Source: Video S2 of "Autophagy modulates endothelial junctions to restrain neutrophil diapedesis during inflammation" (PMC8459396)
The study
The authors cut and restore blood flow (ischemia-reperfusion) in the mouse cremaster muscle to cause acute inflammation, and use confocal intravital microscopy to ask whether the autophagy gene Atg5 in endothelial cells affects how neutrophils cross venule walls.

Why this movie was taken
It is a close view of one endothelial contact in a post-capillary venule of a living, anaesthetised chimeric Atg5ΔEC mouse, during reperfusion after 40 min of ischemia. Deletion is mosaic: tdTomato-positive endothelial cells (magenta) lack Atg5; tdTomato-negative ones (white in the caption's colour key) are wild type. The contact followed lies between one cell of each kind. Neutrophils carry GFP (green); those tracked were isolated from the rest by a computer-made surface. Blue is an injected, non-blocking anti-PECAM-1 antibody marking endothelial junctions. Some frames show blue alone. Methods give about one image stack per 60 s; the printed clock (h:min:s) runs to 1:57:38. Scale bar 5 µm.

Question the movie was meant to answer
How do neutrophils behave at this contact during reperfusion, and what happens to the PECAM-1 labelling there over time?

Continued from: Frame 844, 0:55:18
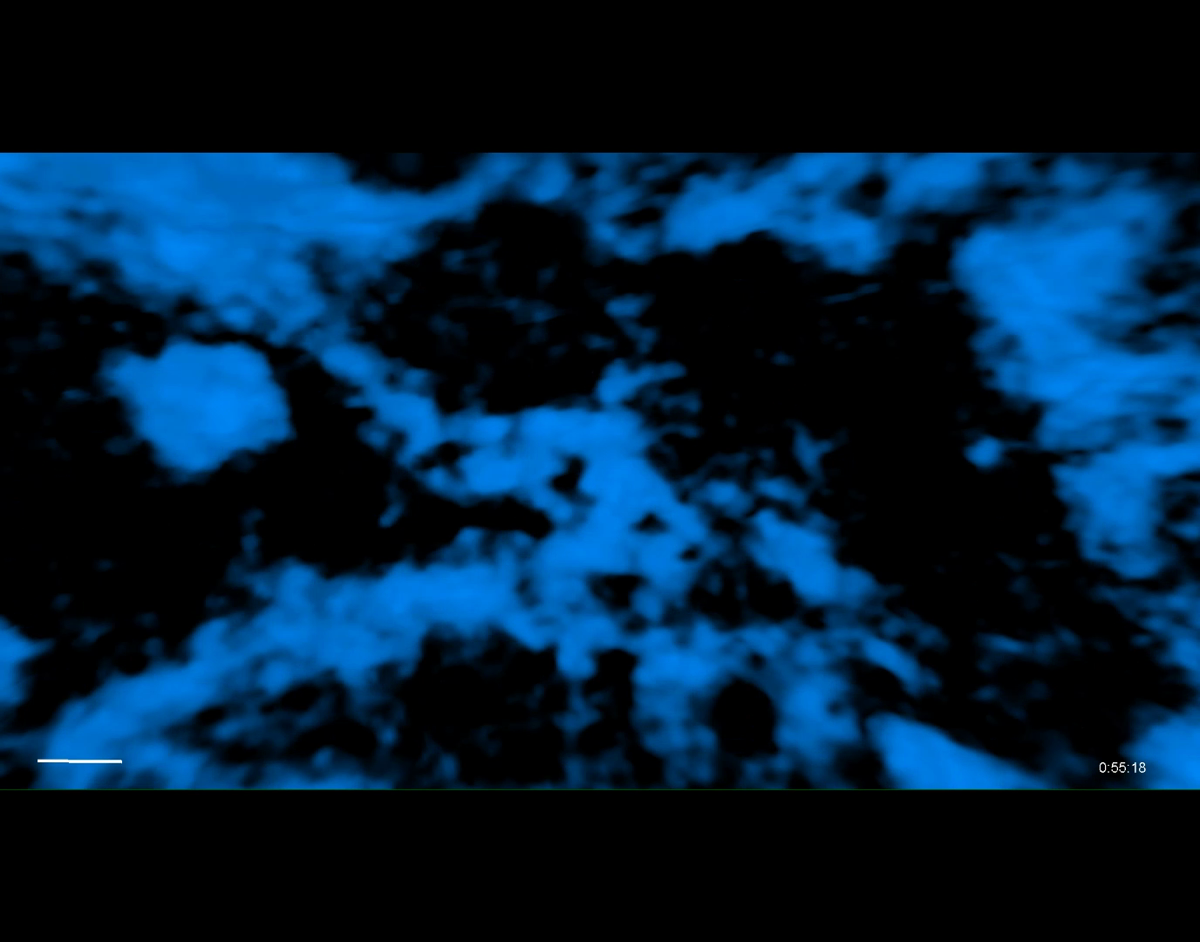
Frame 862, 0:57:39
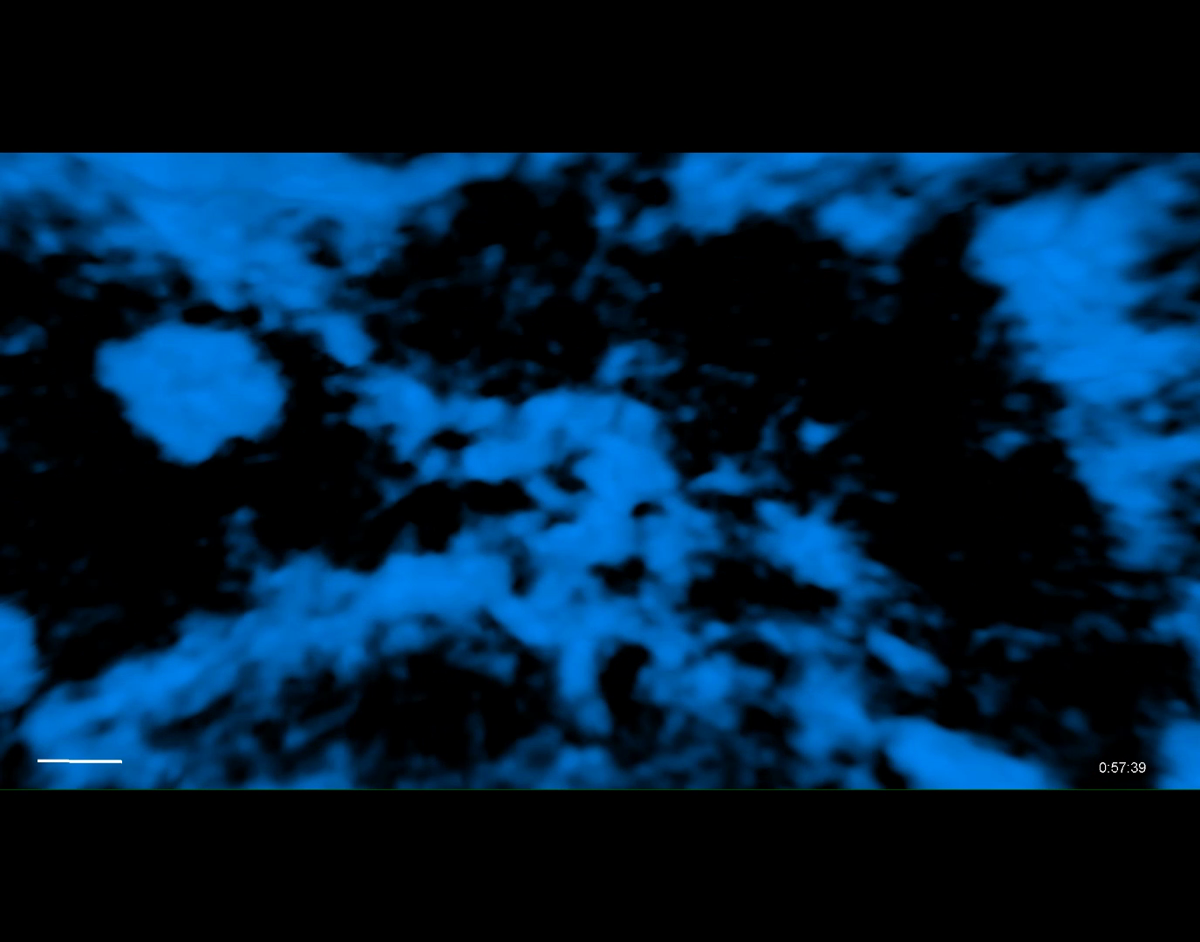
The endothelium narrows the crossing site after neutrophil #5 but does not reseal it, and the narrowing does not last. The gap in PECAM-1 shrinks from about 2 by 3 µm at 0:55:18 to a dim slit about 1 by 3 µm at 0:55:53, the smallest it has been since #5 left. By 0:57:04 it is wider again, roughly 2 by 2.5 µm, with faint signal along part of it. That fits membrane or PECAM-1 beginning to return across the opening and then drawing back, though dim signal could also come from another depth.

Neighbouring junction behaves in a similar way. The elongated PECAM-poor strip beside the site stays open, and a gap about 2–3 µm long in the band just below dims at 0:55:53 and is clear again at 0:57:04. A rounded opening 3–4 µm across, farther below, is gone by 0:55:53. PECAM-1 therefore rises and falls within about one stack at several points, so the tracked site is not alone in being unsettled. No neutrophil is displayed, so these shifts need not involve a cell in transit, although one could be hidden. Whether Atg5 loss slows closure remains untested.

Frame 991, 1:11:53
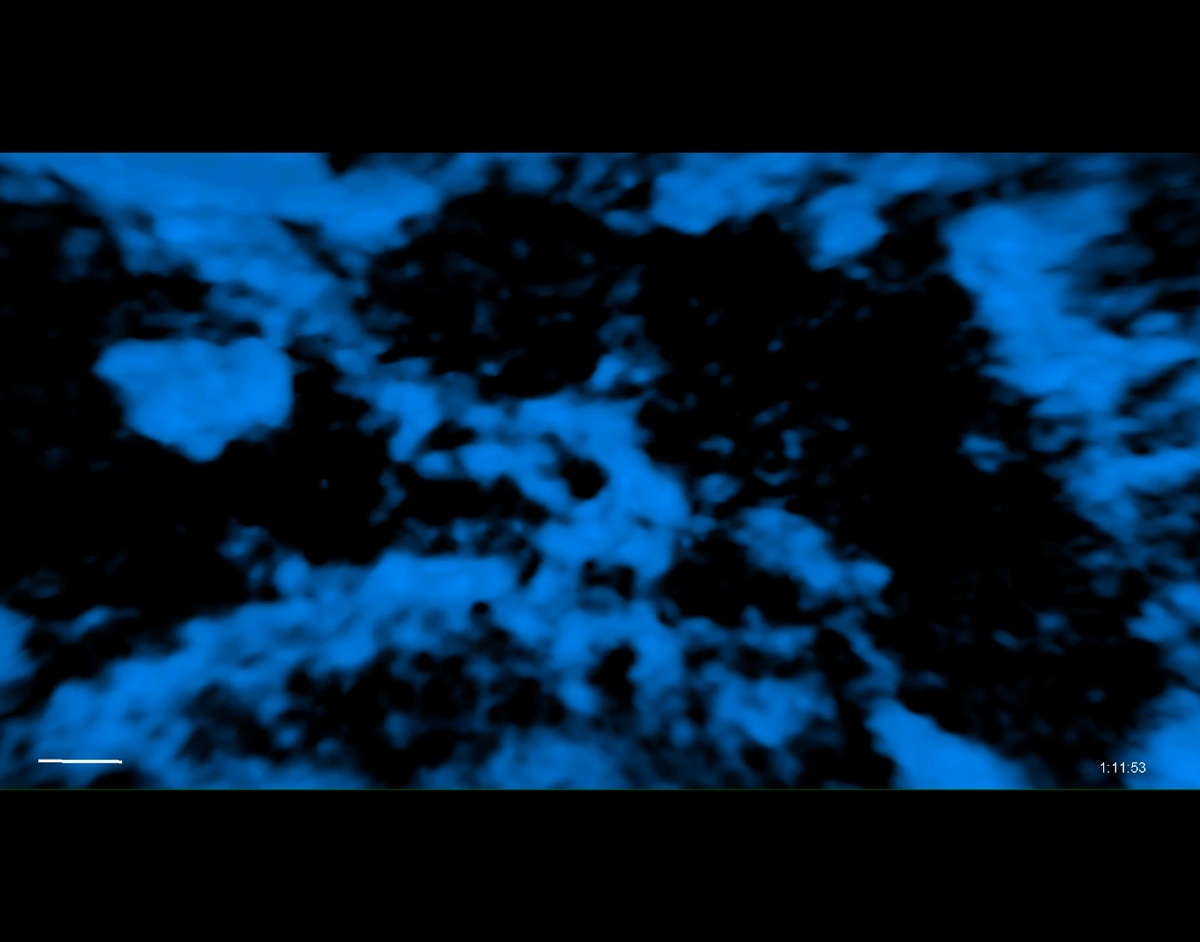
The endothelium reopens the site before neutrophil #6 appears, then shows a similar gap after it leaves. The opening is already about 2.5 by 3.5 µm at 0:57:56 and stays at least that large through 1:00:52 with no neutrophil displayed, so the narrowing after #5 did not lead to resealing. A hidden cell could have pushed it open, but an unstable junction would also explain it.

Neutrophil #6, about 8 by 7 µm when first displayed at 1:01:55, lies partly behind PECAM-1 and about 3 µm to the side of the gap. By about 1:05 its body has shifted over the opening, and by 1:07:20 PECAM-1 veils its rim but not its centre. It then shrinks to about 8 by 7 µm at 1:08:56 and 6 by 5 µm at 1:10:59, when most of it is veiled and only a part about 3 µm across remains clear at the opening. It is no longer displayed by 1:11:53. Passage is therefore likely, though the final exit is not captured. It is displayed for about ten minutes, against about seven for #5, so repeated use has not obviously sped crossing.

A PECAM-1-rimmed gap about 2.5 by 4 µm remains, consistent with repeated, incomplete resealing. Whether Atg5 loss is responsible is still untested here.

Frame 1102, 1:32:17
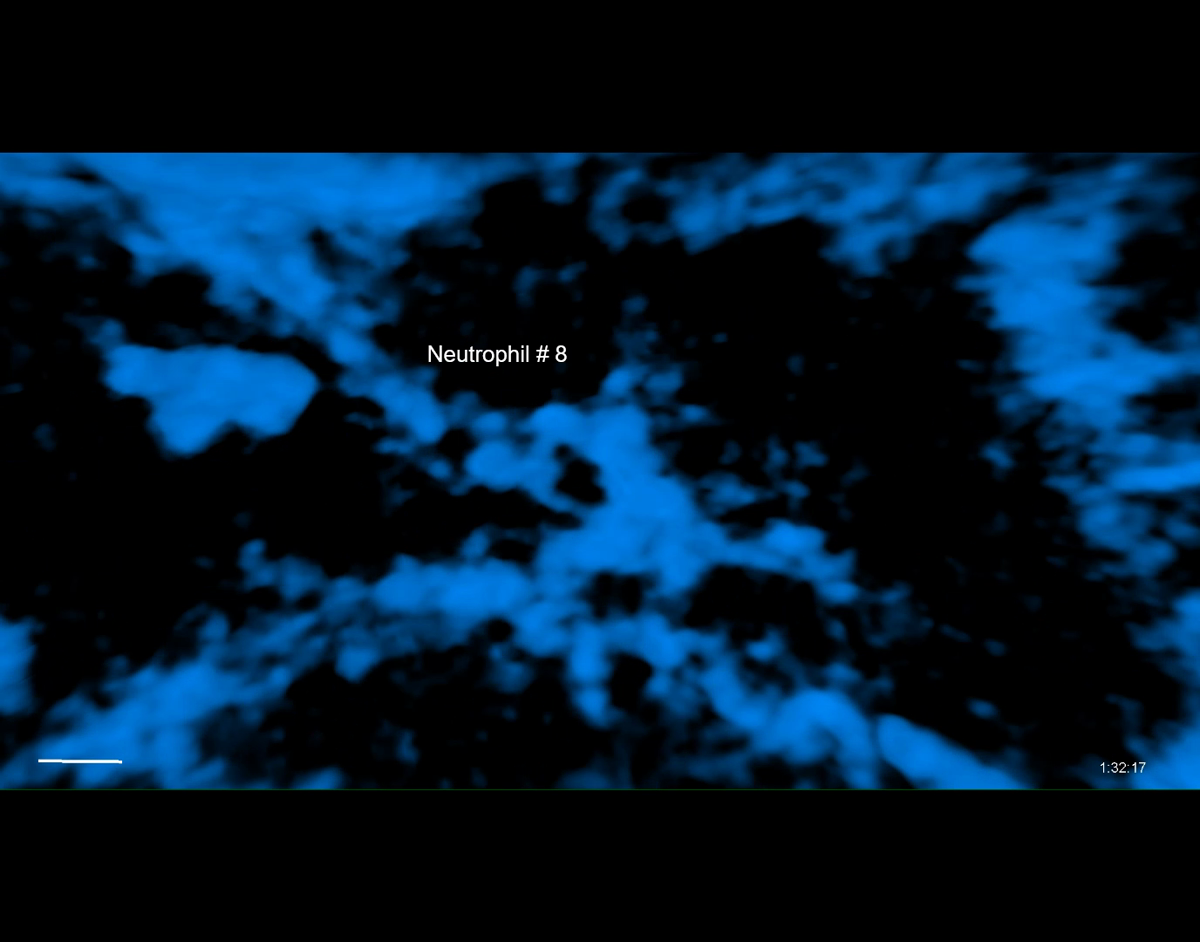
Neutrophils #7 and #8 both probably pass through the tracked gap, about twelve minutes apart. Neutrophil #7 is about 8 by 7 µm over the gap at 1:12:51. Within about three minutes only a clear piece 2–3 µm across remains, centred in the opening with a veiled rim, and a thin sliver lies nearby. This resembles the split seen with #2 and #5 and fits a trailing part still in the pore, though the computed surface may have lost the rest. It is gone by 1:17:02, and the gap, about 2.3 by 3.2 µm at 1:21:06, widens slightly before the next visit with no tracked cell in it.

Neutrophil #8 first sits about 5 µm from the gap, on a neighbouring stretch of junction, at 1:24:55, leaving the gap exposed. It then moves toward the opening: at 1:26:26 its edge touches the gap, by 1:27:10 it covers most of it, and at 1:29:22 it is centred there, about 7 µm across. At 1:30:06 its clear part has shrunk to about 5 by 4 µm inside a veiled rim. A neutrophil that lands beside a junction and finds its way to this opening suggests that the site is being sought out, although a short random crawl could also bring it there. No neutrophil is displayed by 1:31:33; its exit is not captured. The gap still measures about 2.5 by 4 µm at 1:32:17, so the junction has not resealed.

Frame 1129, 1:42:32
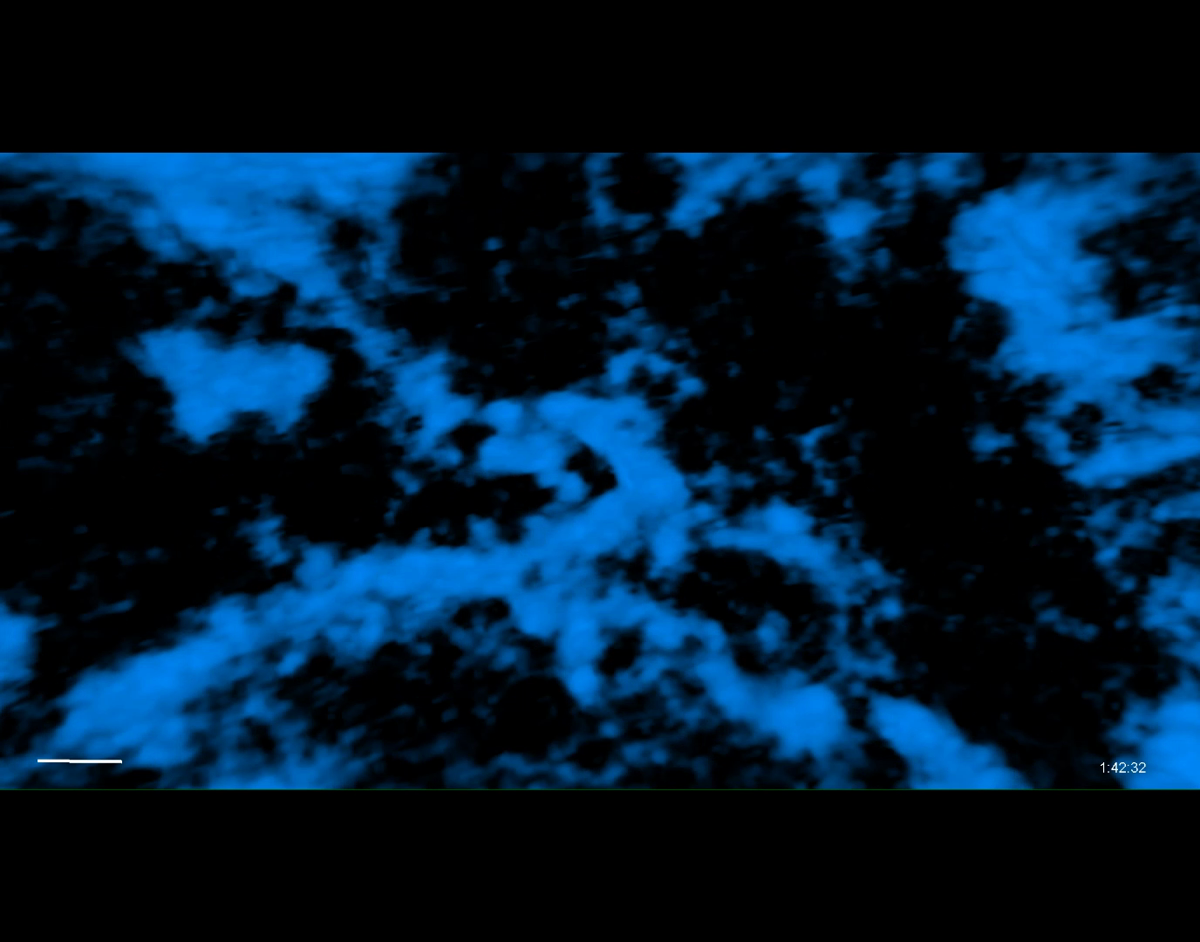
The endothelium leaves the tracked site open for another ten minutes with no neutrophil displayed. The gap stays in place with its PECAM-1 rim in every stack, varying between about 2 by 3 and 3 by 5 µm, and at 1:42:32 it is still roughly 2 by 3.5 µm. A cell held in the pore is therefore not obviously what keeps it open, although an untracked cell would be hidden. Traffic may also have slowed, since an open gap probably still needs chemokine and adhesion cues to draw neutrophils.

Just below, a gap of about 3.5 by 2.5 µm in the neighbouring junctional band never settles. It partly fills, as at 1:36:41, and is clearly open again at 1:38:53–1:39:37 and 1:41:48. PECAM-1 can therefore return there for a minute or two without holding. The PECAM-poor strip on the other side of the tracked site also persists. Instability extends along this three-cell corner and is not confined to the hole used by neutrophils, which would suit a junction with generally poor PECAM-1 turnover, thinning antibody label, or tissue strain; the movie does not separate these.

The raggedness at 1:42:32 affects the whole field and probably reflects imaging, not PECAM-1 breakup.

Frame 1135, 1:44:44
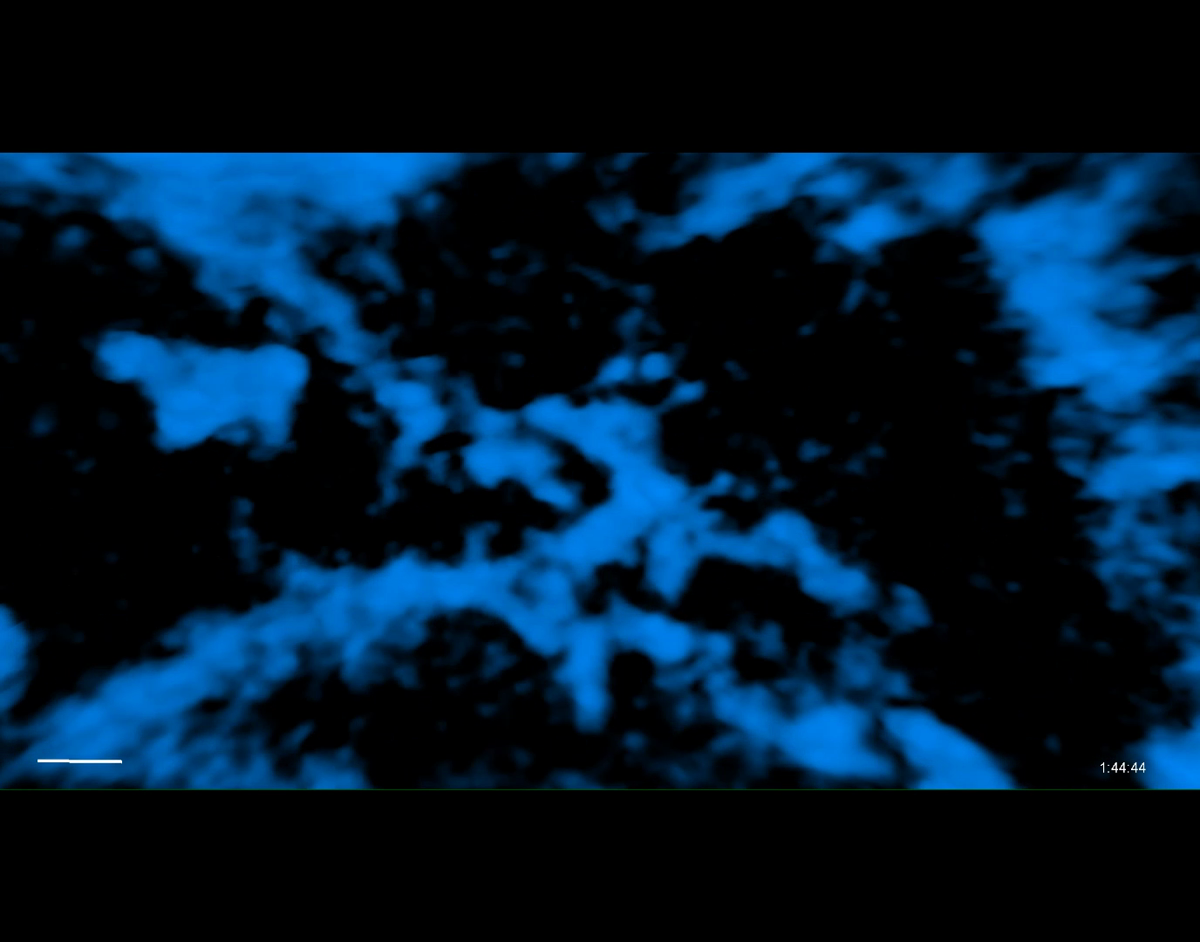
The endothelium still does not reseal the tracked gap, and PECAM-1 along the neighbouring junction stays unsettled. The gap is open, roughly 2–3 µm wide, in each view with no neutrophil displayed. At 1:44:44 a smaller gap, about 3 by 2 µm, interrupts the band just below, which was more continuous at 1:44:00. This continues the opening and partial filling already seen at that spot, perhaps as overlapping margins shift, although a change within a single image stack could also come from depth.

Between 1:43:16 and 1:44:00 PECAM-1 texture becomes smoother everywhere at once, which supports an imaging origin for the earlier raggedness. The PECAM-1-rich patch on the Atg5-deficient cell moves about 1 µm away from the crossing site, back to where it lay before the ragged stack, while the site itself barely moves. Movement that reverses within two stacks is more likely tissue motion than endothelial retraction.

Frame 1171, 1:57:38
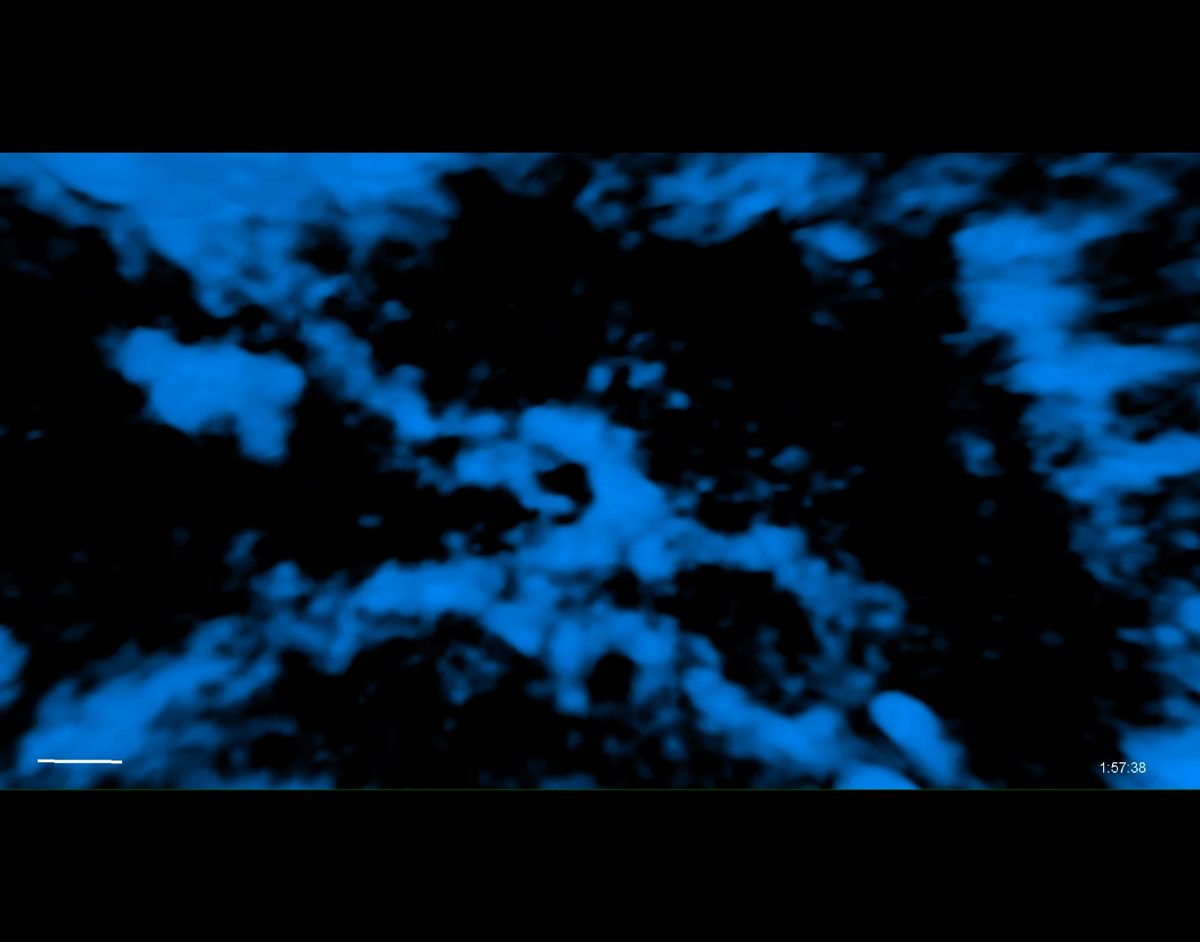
The endothelium ends the recording without resealing the tracked site. The gap stays in place for these last 13 minutes and finishes about 3 µm across inside a nearly complete PECAM-1 rim. No neutrophil has been displayed here since 1:31:33, so the opening has probably outlasted the last tracked cell by about 26 minutes, unless an untracked leukocyte is hidden.

PECAM-1 is not frozen nearby. The gap just below opens at 1:49:52, fills partly by 1:50:36, and is present again in changing shapes to the end. No neutrophil is displayed there, so strand rearrangement is enough to explain it. The PECAM-1-rich patch wanders by about 1 µm and comes back, which favours tissue motion over retraction.

Over the whole recording PECAM-1 labelling also thins. Around the site its coverage falls from about 76% in the first five minutes to 51% in the last ten, and it falls by a similar proportion along a wild-type stretch at the upper edge, so bleaching or antibody uptake is more likely than a loss peculiar to Atg5-deficient contacts. The tracked gap is more than this general thinning, because it keeps one place and a bright rim.

Overall, a site that had only a narrow slit by 0:05:10 became a lasting gap that eight tracked neutrophils engaged in turn. Defective removal or recycling of junctional proteins without Atg5 could explain this, but PECAM-1 alone cannot show an open membrane, and a wild-type contact is needed to test it.

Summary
In this inflamed venule, neutrophils cross a wall of endothelial cells by working through the junctions, which the endothelium must then reseal. Here an Atg5-deficient cell adjoins a wild-type one. Before any neutrophil is displayed, the future crossing site has only a narrow PECAM-1-poor slit, 1 µm or less wide (0:01:08–0:05:10). Neutrophil #1 engages it from 0:05:54, a gap about 2 µm wide underlies it at 0:09:49, and by 0:14:55 the cell lies almost wholly behind PECAM-1. Neutrophil #2 follows from 0:15:52 and is gone by 0:22:16; the gap then stays exposed for about fourteen minutes. Neutrophils #3 to #5 arrive in quick succession between 0:36:49 and 0:45:51, #6 at 1:01:55 and #7 by 1:12:51. Neutrophil #8 appears beside the gap at 1:24:55 and moves onto it by 1:29:22. Between visits the gap narrows to a slit (0:55:53) and reopens by 0:57:56. No neutrophil is displayed from 1:31:33, yet the gap is still about 3 µm across at 1:57:38.

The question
Neutrophils use one spot repeatedly: eight tracked cells engage it in turn. They begin mostly in front of PECAM-1 or beside the gap, and typically end with a shrinking clear part in the opening while the rest is veiled; 0:13:07–0:14:55 (#1), 0:15:52–0:21:23 (#2), 0:36:53–0:39:43 (#3) and 0:48:34–0:52:23 (#5) are the most convincing. Each is displayed for about 3–10 minutes. The common front-to-behind order fits one-way traffic, but the lumen is not identified, so direction relative to blood is unproven. PECAM-1 at the contact develops a rimmed gap that is found in every unobstructed stack from 0:22:16 onward. It averages about 4 µm² before #3 and roughly 7–8 µm² after #7, fluctuating without closing. PECAM-1 labelling also thins over the whole field, so some of that widening may come from fading label. The movie supports repeated use of a persistent site, but cannot show an open membrane or that Atg5 loss is the cause, since no wild-type contact is followed with neutrophils.

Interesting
1. The tracked gap never closes, and a neighbouring gap just below also keeps opening and partly filling (for example 1:36:41–1:41:48). A generally unstable corner where three cells meet could explain both, as could local damage left by neutrophils. The pattern is fairly sure, its cause unknown. Image VE-cadherin and a membrane dye with intravascular dextran at mixed and wild-type contacts and corners.

2. A narrow PECAM-1-poor slit lies at the crossing site in most stacks before any displayed neutrophil. It could mark a pre-existing weak point that neutrophil #1 widened; similar specks occur elsewhere and an untracked cell could be hidden, so confidence is moderate at best. Record PECAM-1 before reperfusion and test whether slit positions predict crossing sites.

3. A compact PECAM-1-rich patch about 11 by 8 µm keeps its size over an Atg5-deficient cell while PECAM-1 elsewhere thins, by about a third both at the site and along a wild-type stretch of the upper edge. The patch might be a retained internal pool, membrane folds or an adherent PECAM-positive cell; the thinning may be antibody uptake or bleaching. The observations are moderately sure, the interpretations weak. Quench surface antibody, add platelet and leukocyte markers, and compare wild-type cells.

